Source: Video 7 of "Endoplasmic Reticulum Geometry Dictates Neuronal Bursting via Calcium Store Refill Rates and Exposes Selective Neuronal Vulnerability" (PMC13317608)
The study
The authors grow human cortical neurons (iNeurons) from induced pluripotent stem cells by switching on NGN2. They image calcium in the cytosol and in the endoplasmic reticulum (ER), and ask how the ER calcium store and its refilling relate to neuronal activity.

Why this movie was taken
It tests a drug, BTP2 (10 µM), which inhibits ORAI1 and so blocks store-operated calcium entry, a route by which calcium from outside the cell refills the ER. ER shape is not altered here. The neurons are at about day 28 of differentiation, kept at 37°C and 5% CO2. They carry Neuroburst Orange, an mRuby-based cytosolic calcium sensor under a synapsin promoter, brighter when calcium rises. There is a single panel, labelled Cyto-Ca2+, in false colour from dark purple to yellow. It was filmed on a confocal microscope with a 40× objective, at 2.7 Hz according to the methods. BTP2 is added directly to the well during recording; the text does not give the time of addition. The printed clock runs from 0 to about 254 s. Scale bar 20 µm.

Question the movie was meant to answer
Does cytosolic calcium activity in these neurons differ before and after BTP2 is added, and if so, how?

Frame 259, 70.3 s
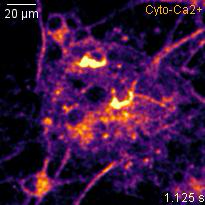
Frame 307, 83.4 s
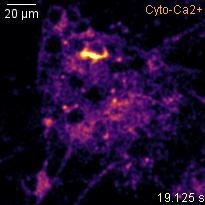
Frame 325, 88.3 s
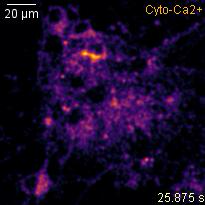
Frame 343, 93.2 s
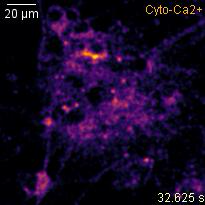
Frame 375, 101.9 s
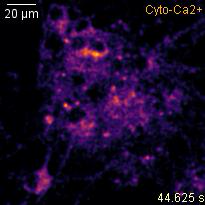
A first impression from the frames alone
Bursts shrink to nothing while their spacing stays the same or lengthens. Frames and notes: post-card bursts start near 1, 20, 38, 55, 74 and 93 s, with sizes of about 100, 85-90, 75, 60, 40 and 20% of baseline. Remnants follow near 113, 131, 149, 166 and 184 s, the last ones near noise. Intervals are 16.5-17.25 s before the card and about 17-19.5 s after it. In relaxation-type models, where each burst leaves depression behind, a smaller burst should need less recovery and the next one should come sooner. That shortening is not seen. Inference: the interval is probably set by something that does not scale with burst size, such as intrinsic slow currents in a few cells, drive from outside the field, or a store-independent process, while recruitment fails separately. A drug that also slows recovery could cancel an expected shortening.

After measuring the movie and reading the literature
Calcium bursts fade but keep their beat
In one clump of neurons, after a drug that blocks calcium-store refilling, shared calcium bursts shrank about 25-fold while all ten gaps between them stayed at 17 to 19 s; the paper plots this same trace and reports that electrical bursts keep their frequency in the drug, so an electrical clock with a store-set burst size is the likely, but here untested, cause.

What could not be tested comes first: one BTP2 movie, no vehicle movie, no voltage from this field. The timing result is measured; its cause is inferred.

Before the drug, the clump of human neurons flashes together every 17 s. After the BTP2 card it flashes again, mostly weaker each time, until by about three minutes nothing is visible. The first reader noticed that the beat does not speed up as the flashes fade. In this one field that is correct. After registering the movie and undoing its colour table, three intervals before the card average 17.0 s and all ten after it lie between 17.4 and 19.0 s, while size falls about 25-fold. There is no detectable trend or dependence on preceding size; the slope's error leaves room for shortening of up to about 10%. The four beats at 131-184 s recur at the expected times with the spatial pattern of the large bursts, above every off-phase and displaced-map control, although plain autocorrelation misses the last of them. After 186 s nothing is found. 'Same or lengthens' is best stated as one step across the unfilmed gap, then constant; the step lies within the 17.5-19.8 s of untreated cultures, so it cannot be assigned to the drug.

The inference needs trimming. Shortening is not a general prediction: the paper's store-based model, with refill off, fades at a near-constant to lengthening period (Fig. 4D). 'Recruitment fails separately' is not the main pattern: 83 of 94 strong sites sit at half to nine-tenths size at the fourth burst and 69 of 94 at a tenth to three-tenths at the sixth. Sites are not cells, and the share above threshold does fall, so some dropout is possible. Late small peaks in the paper's CPA rundown look more closely spaced by eye, though near noise.

The simplest account is that action-potential-driven network bursts keep time and the ER store sets the calcium yield. Sodium-channel and synaptic blockers abolish the bursts, field potentials persist in BTP2, and network burst frequency is reported unaffected in three wells (legend only; plot not seen). Those are other wells.

None of this is new in kind. Fig. 4A plots a matching trace and the text states the rundown. In carp horizontal cells, removing external calcium left the interval unchanged while the amplitude ratio fell; in striatal neurons a store-entry blocker cut frequency instead. What remains is the measured absence of interval-size dependence in one field. Simultaneous voltage and calcium recording with a vehicle control would decide the cause.

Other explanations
1. Autonomous IP3R/ER calcium oscillator damped by loss of refill (the paper's model), about 15%. For: Fig. 4D with zero refill has the same envelope; read by eye, its intervals go from about 17 to about 20 s, so no shortening is expected there either. Against: TTX and synaptic block stop the bursts; no progressive lengthening in the data. My partial re-run, with guessed cytosolic volume and one constant, lengthened 18 to 28 s in one setting but failed to oscillate or to reproduce the figure in most, so it carries little weight.
2. Shrinking electrical bursts or partial recruitment loss (off-target BTP2, weaker synapses), about 15%. For: no voltage here; MEA frequency does not report spikes per burst; falling share of sites above threshold. Against: graded decline in the 94 sites, width roughly kept.
3. Focus drift, bleaching, clipping or phototoxicity as cause of the decline, below 5%. For: stage jumps, baseline step at the card (about 32 to 23.5), no vehicle. Against: registration is stable after frame 375 and baseline rises while bursts vanish.
4. The 17.0 to 18.3 s step as a drug effect on the clock: undecided. All 10 intervals are longer than before, but the step spans an unfilmed gap with drug added and lies within untreated 17.5-19.8 s.

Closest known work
PMC13317608 (source, passages opened): same trace and rundown, electrical burst frequency unaffected by BTP2; calcium intervals not measured in what I read. Nearest outside paper: PMC4053414 (opened): carp horizontal cells, caffeine-driven oscillations; without external calcium the interval is unchanged (25.3 against 25.8 s, 7 cells with two transients) while the second-to-first amplitude ratio falls from 0.60 to 0.18. Same split of size from timing when refill is limited; differs in single isolated cells, caffeine and ryanodine receptors. But in that paper high calcium shortened the interval, so timing was not wholly independent of calcium entry. PMC6927941 (opened): striatal neurons under TTX; SKF96365 cuts oscillation frequency about tenfold, the opposite outcome. PMC9262387 (opened): respiratory network in which separate currents are proposed to generate rhythm and burst pattern; no store block. PMC5808224 and PMC7198714 were seen as search abstracts only. Left as new: only the measured lack of interval-size dependence in this one field.

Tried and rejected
Duplicate or spliced frames: none outside the title card. Plain autocorrelation for the last tail beats: negative for 145-200 s and later. Beats after 186 s: none by a test that does find the earlier beats. Interval-size correlation: not significant either way. Per-tile count as recruitment measure: confounded by threshold, so size histograms were added. Re-running the published model: missing inputs, most settings failed, not used beyond direction. Tests that could not be run: vehicle control, second BTP2 well, voltage with calcium, wider field to locate the pacemaker.

